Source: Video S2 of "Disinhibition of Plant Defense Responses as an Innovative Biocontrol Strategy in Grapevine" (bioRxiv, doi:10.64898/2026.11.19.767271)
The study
The authors test whether sodium butyrate (NaBut, a histone deacetylase inhibitor), alone or with the yeast-extract defence inducer Belvine, affects grapevine disease. Separately from the plant tests, they check whether the products act directly on the pathogens.

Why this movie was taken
It belongs to a direct-effect assay, with no plant present, on the downy mildew oomycete Plasmopara viticola. Sporangia were left in water for 1-2 h to release zoospores, then treatment was added, here NaBut at 0.1 mM final, the lowest of four doses (0.1, 1, 5, 10 mM); other videos show an untreated control and Belvine. About 2 min after treatment, 20 µL was loaded into a Malassez counting chamber, whose grid forms the bright lines. The view is a single low-magnification light-microscope field with no fluorescent marker. Zoospores entering grid squares per minute were counted. Recordings are described as 1 min long; no clock or scale bar is visible in the frames supplied, and the frame interval is not given. Some assays were repeated up to 1 h later; which time point this is is not stated.

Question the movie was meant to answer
How do zoospores behave in 0.1 mM NaBut, and does this dose affect their mobility?

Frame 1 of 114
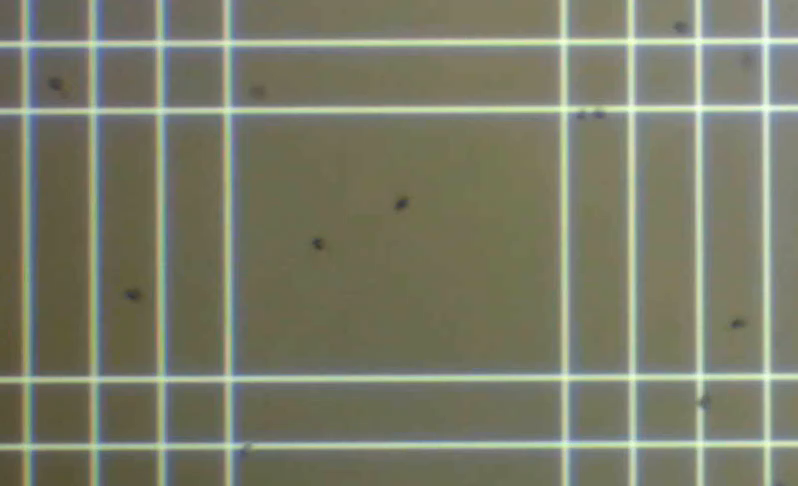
The system is a suspension of *Plasmopara viticola* zoospores, the stage that carries downy mildew through water to grapevine stomata. In water, a sporangium divides its contents into several zoospores, each a wall-less cell with two flagella. As known from other oomycetes, dynein motors bend both flagella: the forward one carries stiff hairs that reverse its thrust and pull the cell. The rear one was long seen as a rudder, but in *Phytophthora parasitica* it adds a smaller thrust and pauses during turns, while the front one changes its stroke to re-aim the cell (PMC9068220). Swimming runs on stored reserves and ends when the cell sheds or retracts its flagella and builds a cyst wall.

The test is whether 0.1 mM NaBut disturbs this swimming directly, with no plant defence involved. Effects through histone acetylation and new transcription would probably be slow, so a loss of motility within minutes would suggest a faster effect on energy supply, membranes or flagella.

About a dozen dark bodies lie scattered singly, apart from one close pair, with no sign of mass clumping. If the ruling is standard Malassez, they are roughly 10 µm across, compatible with zoospores, though cysts or small sporangia are not excluded. Several are blurred, probably because they sit at other depths. Flagella are unresolved, and one frame cannot separate swimmers from stationary cells; displacement in later frames must do that.

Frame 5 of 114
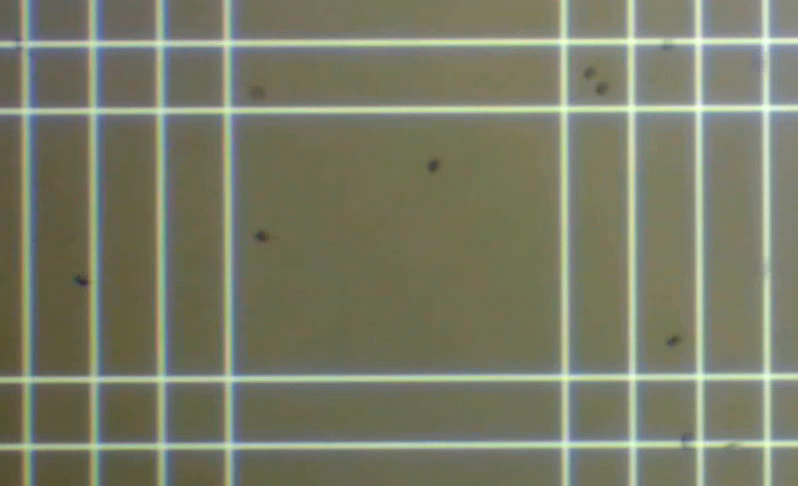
Most of these zoospores are swimming under their own power. Neighbouring cells travel steadily along separate headings: the two in the central rectangle move apart while another crosses a grid line, so drift of the water alone cannot explain the movement. If the ruling is standard Malassez, as its 5:4 rectangle suggests, several cells cover about 35-50 µm, or four to five body lengths. Their fairly straight paths imply that the flagella are beating in coordination, powered by ATP. The unknown frame interval prevents a speed estimate.

The close pair travels and turns as a unit about one cell width apart. They may be incompletely separated sister zoospores or simply temporarily attached, though shared swimming by chance is possible. One blurred body beside the central rectangle stays fixed, perhaps a cyst or debris.

So 0.1 mM NaBut has not abolished motility here; partial slowing can be judged only against the untreated control.

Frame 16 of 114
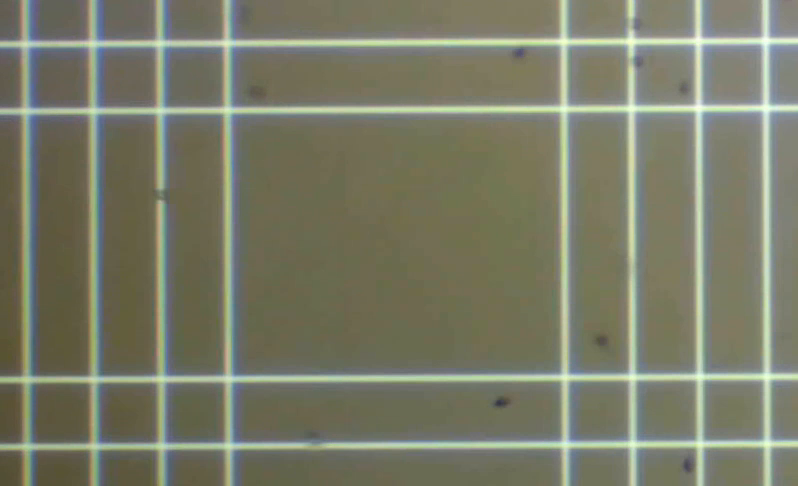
Most zoospores keep swimming without visible fatigue. The cell leaving the top of the central rectangle and the one crossing its lower right corner have travelled about 105 and 135 µm, if the ruling is standard Malassez, on nearly straight tracks with roughly equal steps throughout. Such regularity implies sustained ATP supply and flagellar beating.

Another zoospore left the rectangle along a steady path, made little headway for a moment, then resumed on a new heading at a sharp angle. In *Phytophthora*, a brief stop of the rear flagellum with a changed front stroke reorients the cell (PMC9068220), so this is probably a normal turn rather than the onset of arrest. One cell near the lower right stays within a small area, perhaps circling or slowing before encystment.

The close pair met a third zoospore that was already hovering at the upper right. After the three mingled, only one swam off at full pace. The other two mostly hovered within a few micrometres of the meeting place, and at the end one of them is moving away. Identities become ambiguous, but no tight pair remains, which weakens the idea of incompletely separated sisters. Hovering after an encounter could be repeated turning or brief surface contact. Cells at 0.1 mM NaBut thus retain propulsion and turning, though a few pause, and the previously fixed body remains fixed.

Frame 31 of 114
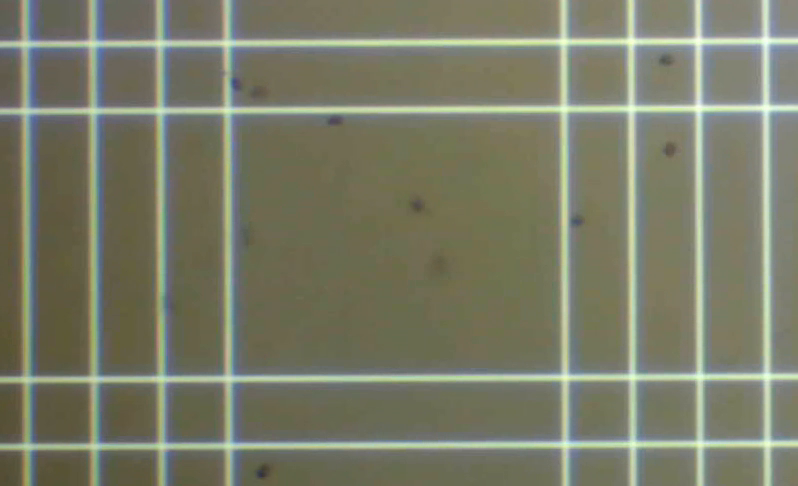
Propulsion is undiminished, and the zoospores are swimming through the whole depth of the water layer. The sharpest cell, running along the lower margin of the central rectangle, covers about 185 µm in a nearly straight line (if standard Malassez). Its steps match those seen earlier, so its flagella show no sign of running short of ATP. A strongly blurred zoospore crosses the rectangle on an equally straight course of about 140 µm, so blur here mostly marks depth rather than poor condition.

Turning also persists. One cell near the upper right reverses sideways and then descends. Another to the left barely advances, then moves off and curves into the rectangle, coming into focus, so it may first have been swimming vertically. Another at the upper right lingers before shifting modestly, perhaps circling or pausing.

The lower-right cell I suspected of slowing before encystment has gone, probably by swimming out of view, which weakens that reading. Only the original fixed body stays put throughout, and nothing here suggests progressive arrest at 0.1 mM NaBut.

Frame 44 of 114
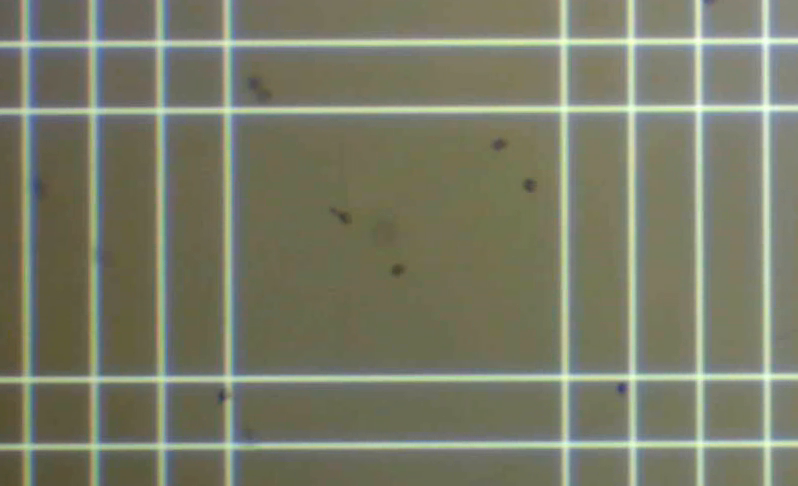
The zoospores still swim at their earlier pace, and one does so while towing a load. It brushes past the fixed body and crosses into the rectangle, gaining about 130 µm in even steps (if standard Malassez) with a small dark body always about one cell length behind. That trailing position suggests a particle stuck to the rear flagellum or a cytoplasmic remnant from zoospore formation. Either way, thrust is sufficient.

As this cell passes, the fixed body shifts by about 5 µm and then stays at its new place. It was probably pushed by contact or by the swimmer's flow, so it is passive and not firmly attached, perhaps debris, a dead cell or a loosely lying cyst.

Two neighbours cover about 120-150 µm, one nearly straight and one along a gentle arc. The straighter one ends beside the fixed body, probably only passing it. Near the upper right, another zoospore almost stops, then swims back at full pace, while one below it bends smoothly through an arc. Steering is therefore retained.

A blurred zoospore in the rectangle slows, then holds position as it fades to a broad ring. It is probably swimming vertically out of focus, though arrest at another depth is possible. New arrivals from below also swim steadily, so collective motility persists at 0.1 mM NaBut.

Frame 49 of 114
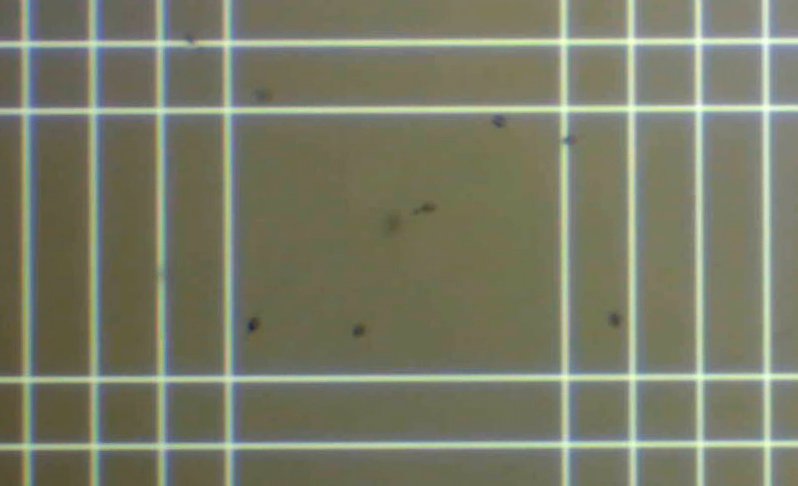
The zoospores keep swimming at a shared, steady pace, and close encounters do not disrupt them. Near the upper right of the central rectangle, two cells pass within about 17 µm (if standard Malassez) and continue on separate headings, each covering roughly 50 µm without slowing or sticking. Contact or adhesion that might lead to clumping is therefore not apparent here.

The load-towing zoospore gains about 64 µm, slightly more than its unburdened neighbours (about 50-60 µm). Its trailing body swings in behind as the course curves, which supports a physical attachment and shows that the drag is small relative to flagellar thrust. This cell also passes across the faded ring without deflection, probably at another depth.

That ring then contracts and darkens while hardly moving sideways, so the cell is changing depth. This weakens the idea of arrest against a surface, though passive sinking is not excluded. The zoospore beside the fixed body swims away, confirming it was only passing. Motility at 0.1 mM NaBut is sustained.

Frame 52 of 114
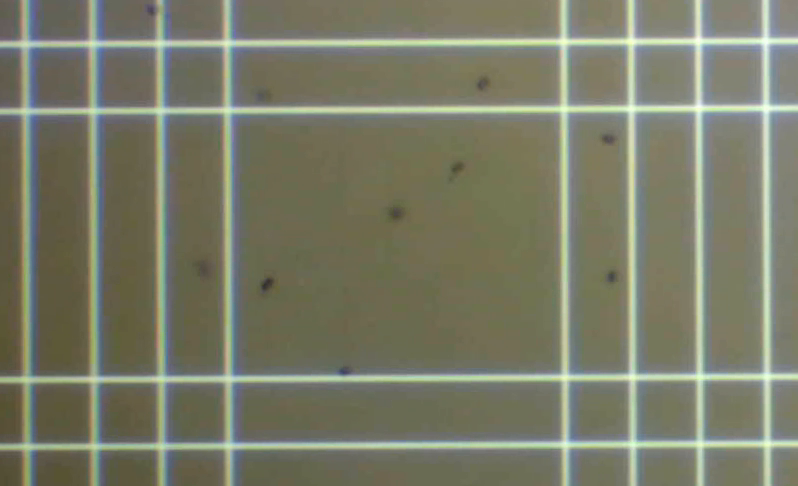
The zoospores keep propelling themselves independently. Most cover about 29-35 µm (if standard Malassez), close to the per-frame pace seen before, and their different headings again exclude drift. The two that passed near the upper right of the central rectangle continue to separate, so their encounter left no adhesion.

The towing zoospore remains the fastest, at about 38 µm. It bends more steeply toward the upper edge while its load swings round behind, so the flagella still steer despite the drag.

Two cells, the one leaving through the upper edge and the one reaching the lower edge, take shorter final steps. They may be tilting in depth or preparing to turn; three intervals are too few to suggest arrest.

The former ring becomes more compact and shifts only about 8 µm sideways, consistent with steep swimming toward focus, though passive movement remains possible. A faint zoospore to its left darkens while travelling at the common pace. Motility at 0.1 mM NaBut therefore persists.

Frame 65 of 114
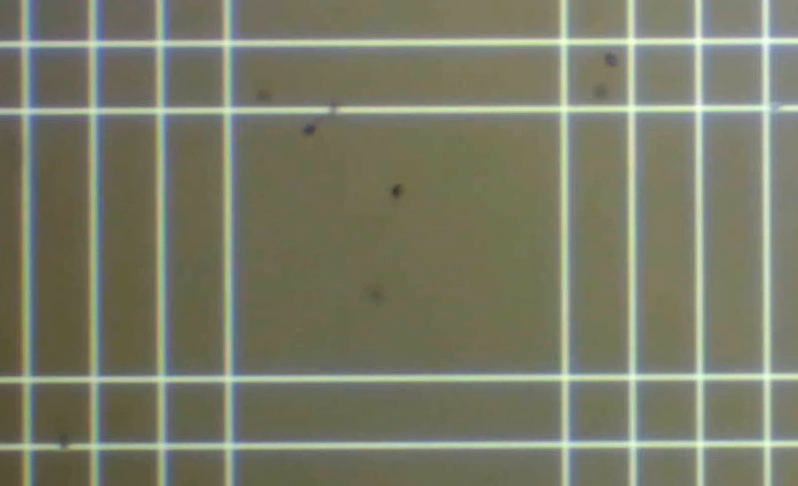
The zoospores keep up their pace, and the cell I had wondered about as sinking or arrested now looks alive and motile. The former ring comes fully into focus as a compact body, yet for about seven frames it hovers in sharp focus, creeping only 1-3 µm per frame (if standard Malassez) while its long axis turns. It then sets off upward, gaining about 13 µm in the last three frames. A body in sharp focus is not climbing through depth, so this late hover was probably a reorientation pause, after an earlier steep swim toward focus. Active departure weakens passive sinking.

Turning remains smooth elsewhere. One zoospore arcs from upward to downward beyond the rectangle's upper right corner without stalling, and the towing cell curves left with its load still behind. It then meets another swimmer at the upper border, and their paths cross: a trailing body is still visible behind the cell that continues downward to the left.

The lower-edge zoospore whose step had shortened swims out of view at full pace, so that was not arrest. Others cover about 125-140 µm steadily. Cells leaving the field explain its sparser look; propulsion and steering persist at 0.1 mM NaBut.

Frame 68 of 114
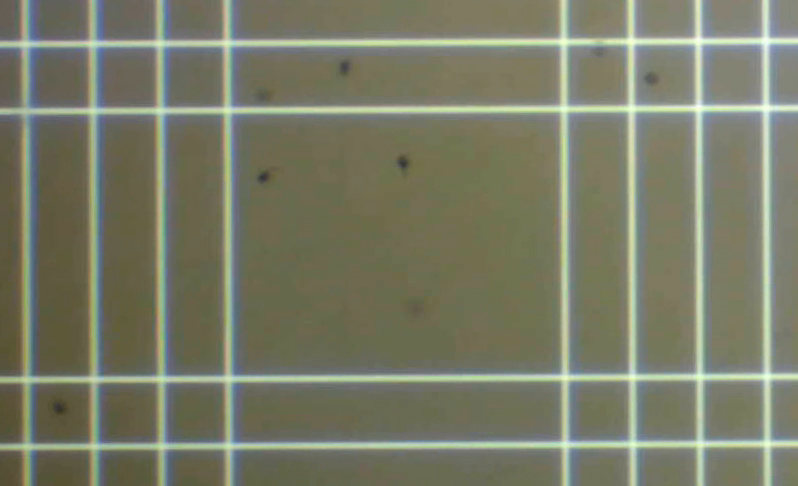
The zoospores keep swimming on independent headings. Four of them, two at the upper right, one above the rectangle and one blurred inside it, each cover about 30-33 µm (if standard Malassez), close to the earlier pace. The upper-right pair passes without sticking or slowing, so contact still triggers no clumping.

The cell descending from the upper border is fastest, at about 49 µm, and a short trailing projection supports my guess that the towing zoospore crossed paths there. The former ring now swims at a modest 22 µm, confirming its recovery of lateral movement.

That cell also shows a faint projection behind it. With two swimmers carrying one, I should loosen my load interpretation: these may be rear flagella or residual cytoplasm, though attached debris or a compression trail remains possible.

The lower-left cell advances about 24 µm without stalling. The fixed body still does not move. Pace thus varies between cells, but nothing indicates progressive arrest at 0.1 mM NaBut.

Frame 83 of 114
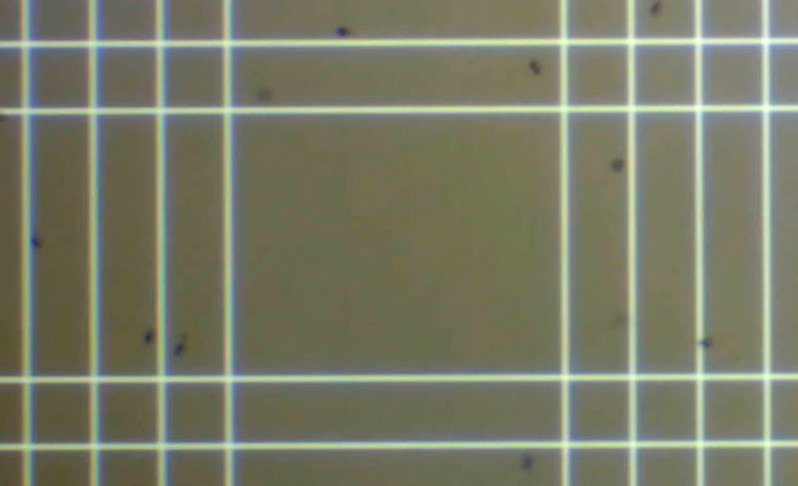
The zoospores sustain propulsion while fresh swimmers replace those leaving. The central rectangle is now empty, yet about ten motile cells occupy the field, up from seven. The earlier sparseness was therefore a passing fluctuation, which also makes counts in single squares noisy.

The former ring cell covers about 115 µm (if standard Malassez) and bends smoothly near the upper border, so its recovery is complete. The towing zoospore travels about 140 µm in even steps with its trailing body still behind, making a compression trail unlikely; an attached load or cell remnant fits better. At the end, a swimmer from below comes within about 24 µm of it.

At the upper right, one zoospore almost stops, then turns back and leaves on a new heading at least as fast as before, so the pause was reorientation rather than failure. A blurred cell crosses about 150 µm almost straight, staying out of focus, so it probably holds its depth. Only the fixed body stays put: 0.1 mM NaBut still causes no visible progressive arrest.

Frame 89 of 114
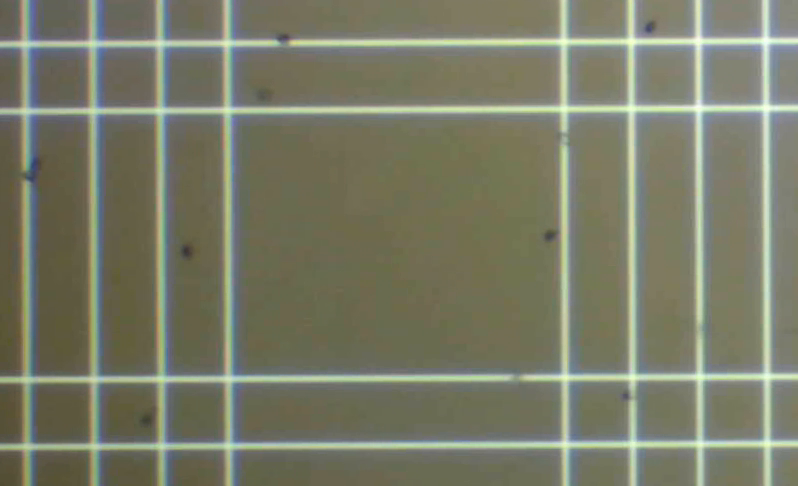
The zoospores keep swimming on independent headings, and a near miss again causes no capture. The load-towing cell and the swimmer approaching it from below go past each other and separate at once, covering about 60 and 70 µm (if standard Malassez), with the load still trailing behind. Most others gain 48-73 µm along straight or gently curved paths, and one enters the emptied central rectangle, so propulsion and steering persist.

At the left margin, a newly arrived zoospore and one swimming toward it converge until their outlines meet. Whether they touch or merely overlap at different depths is unresolved; later frames must show whether they part.

One zoospore at the upper right slows after about 15 µm and holds position over the last three intervals while staying dark and compact. Earlier pauses ended in turns, so reorientation is the likelier reading, but early encystment is possible. This single pause does not show a collective effect of 0.1 mM NaBut.

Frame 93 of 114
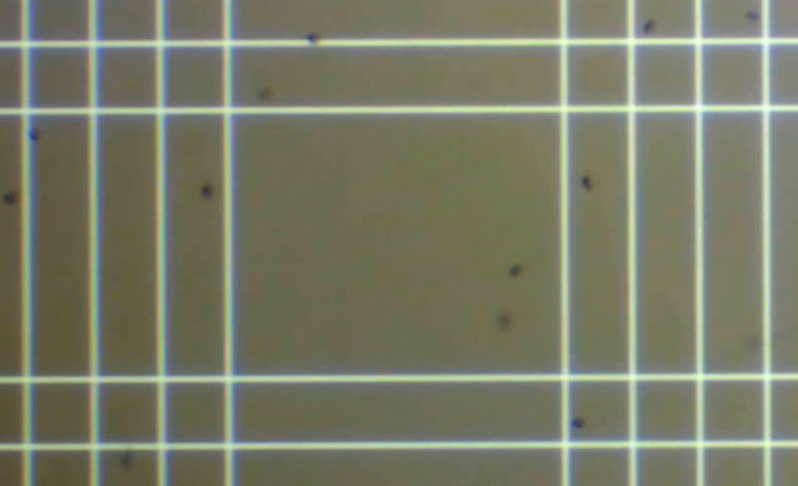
The two zoospores that converged at the left margin were only meeting briefly: over four frames they separate from overlapping outlines to about 50 µm apart (if standard Malassez), each swimming away on its own heading. Whether they touched or passed at different depths is unresolved, but no lasting adhesion followed.

Most other cells keep their usual pace, covering about 33-47 µm in different directions. Two converge inside the rectangle, one clearly blurred and so at another depth. The cell descending at lower left, probably the load-towing one, still trails its small projection. Near the top, another zoospore, until now swimming leftward, hardly moves for one interval and then swims back the way it came, about 22 µm in all and slightly slower than its neighbours. This near-complete reversal after a stop is a reorientation with propulsion restored at once; in *Phytophthora parasitica*, stops like this are active turns, some of them through 180° (PMC9068220).

The paused upper-right zoospore has now held its place through all four further intervals. This makes early encystment more plausible than before, though prolonged turning or attachment would look similar. A new swimmer nearby moves at full pace, so this remains one cell's behaviour, not a collective arrest at 0.1 mM NaBut.

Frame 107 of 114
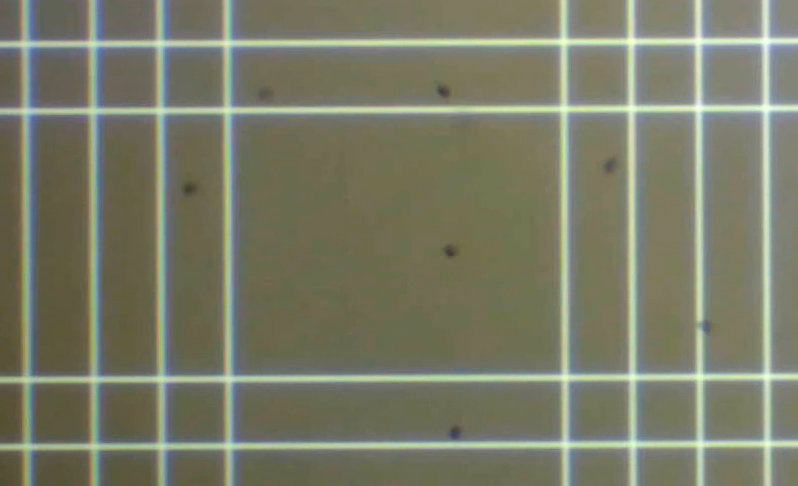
The last candidate for early arrest has started swimming again. The upper-right zoospore hardly moves at first, then heads down past the grid corner, covering about 100 µm (if standard Malassez). I now withdraw encystment for this cell: a cyst that had shed its flagella could not do this, so it was a long pause before a turn or a brief attachment.

The two zoospores converging in the rectangle overlap for a moment, then continue in opposite directions, about 130 and 150 µm each. One stays blurred, so they most likely passed at different depths. Another from below barely advances at first, then crosses into the rectangle, gaining about 160 µm in all. The cell that had stalled near the top curves smoothly downward, about 110 µm, slower but still propelled.

Cells leaving through the margins, including the load-towing one, leave about seven swimmers. All are still motile, and only the fixed body stays put: 0.1 mM NaBut still shows no progressive arrest.

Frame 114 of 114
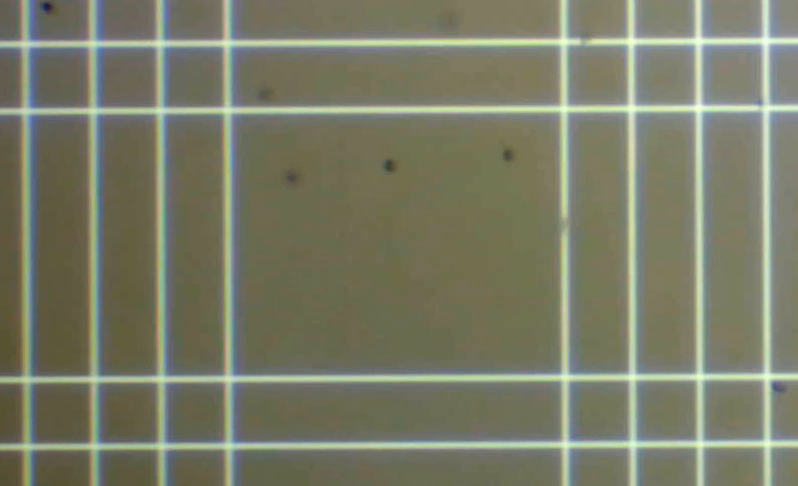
The zoospores end the recording still swimming on independent headings. The cell on the left crosses into the central rectangle, the one at its centre climbs and a third descends from its upper border, each covering about 68-78 µm in fairly even steps (if standard Malassez), the same pace as earlier. A strongly defocused zoospore moves past the third near that border and swims on about 77 µm, so they probably passed at different depths. Another fades while advancing along the right grid line, likely swimming out of focus. One leaves at the bottom, and new swimmers enter from the top and right. Only the fixed body showed no movement of its own; its single small shift came when a swimmer brushed past.

Over the movie, 0.1 mM NaBut neither abolishes nor progressively weakens motility. Flagella, ATP supply and turning evidently keep working, arguing against rapid severe toxicity at this dose. The study's untreated control movie shows nearly the same pace, about 10.6 µm per frame against 10.1 here, so any slowing is small if the frame intervals match. Later effects, including chromatin changes, encystment or infectivity, are untested here.

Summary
*Plasmopara viticola* zoospores are wall-less cells that carry downy mildew through water. From other oomycetes, two ATP-driven flagella propel and steer them until they encyst. In this movie, already started about 2 min or more after 0.1 mM NaBut was added, the zoospores swam from beginning to end. Times are frame numbers because the interval is unknown.

By frame 5 most cells were moving on separate headings, which excludes simple drift. Throughout, their steps stayed near 10 µm per frame (if standard Malassez), and they turned and changed depth. A few paused: three cells on the right hovered for parts of frames 6-27, one cell that faded to a ring hardly moved sideways from about frame 40 to 63, and another paused around frames 86-95. The two whose pauses came later clearly swam away afterwards, as did at least two of the early ones. The field thinned, then refilled by frame 83 as cells left and entered. At frame 114 the visible cells were still swimming at the earlier pace. Only one body, probably debris or a cyst, showed no movement of its own; it was shifted about 5 µm when a swimmer brushed past near frame 33.

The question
At 0.1 mM NaBut the zoospores behave as active swimmers: they travel along straight or curved paths, pause briefly, turn and resume. This dose does not abolish motility or progressively weaken it during the recording: median pace is about 10 µm per frame in every quarter of the movie, and the paused cell recovers in frames 93-107. The study's untreated control movie looks alike, with a median of about 10.6 µm per frame against 10.1 here, overlapping ranges, and few slow steps in both (about 4% and 6% under 3 µm). At 10 mM, by contrast, many bodies stay in place and the median falls to about 3 µm, so the same comparison does reveal loss of motility. This assumes equal frame intervals in all movies. With one field per dose, a difference of a few percent, a change in turning or a reduced motile fraction cannot be excluded. Few cells per square and constant exchange also make counts noisy. Later effects and infectivity are untested.

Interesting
1. Pauses usually preceded a new heading (frames 5-16, 31-44, 68-83), once a near-complete reversal (frames 87-93), and the longest ended in swimming. In *Phytophthora parasitica*, stops are active turns in which the rear flagellum halts and the front one changes stroke (PMC9068220); brief surface attachment is an alternative. I am confident of the pauses, unsure of the cause. High-speed phase-contrast imaging of flagella, with pause frequency compared between doses and control, would test this.

2. One zoospore towed a small body for tens of frames (about 30-93) at normal or slightly higher pace. It could be leftover cytoplasm from incomplete cleavage, or debris stuck to the rear flagellum. Attachment is likely, since the body swung behind through turns; its identity is a guess. Membrane and nuclear dyes with high-magnification imaging could settle it.

3. Zoospores met closely without lasting clumping (frames 44-52, 89-93, 93-107), although *Phytophthora parasitica* zoospores can aggregate (PMC7409359). After one three-cell meeting (frames 8-16), however, two of the cells hovered close by; one of these was already hovering before. Low density or a lack of attraction could explain the absence of clumps; many encounters may be passes at different depths. My confidence is moderate to low. Three-dimensional tracking across cell densities, with and without NaBut, would test it.

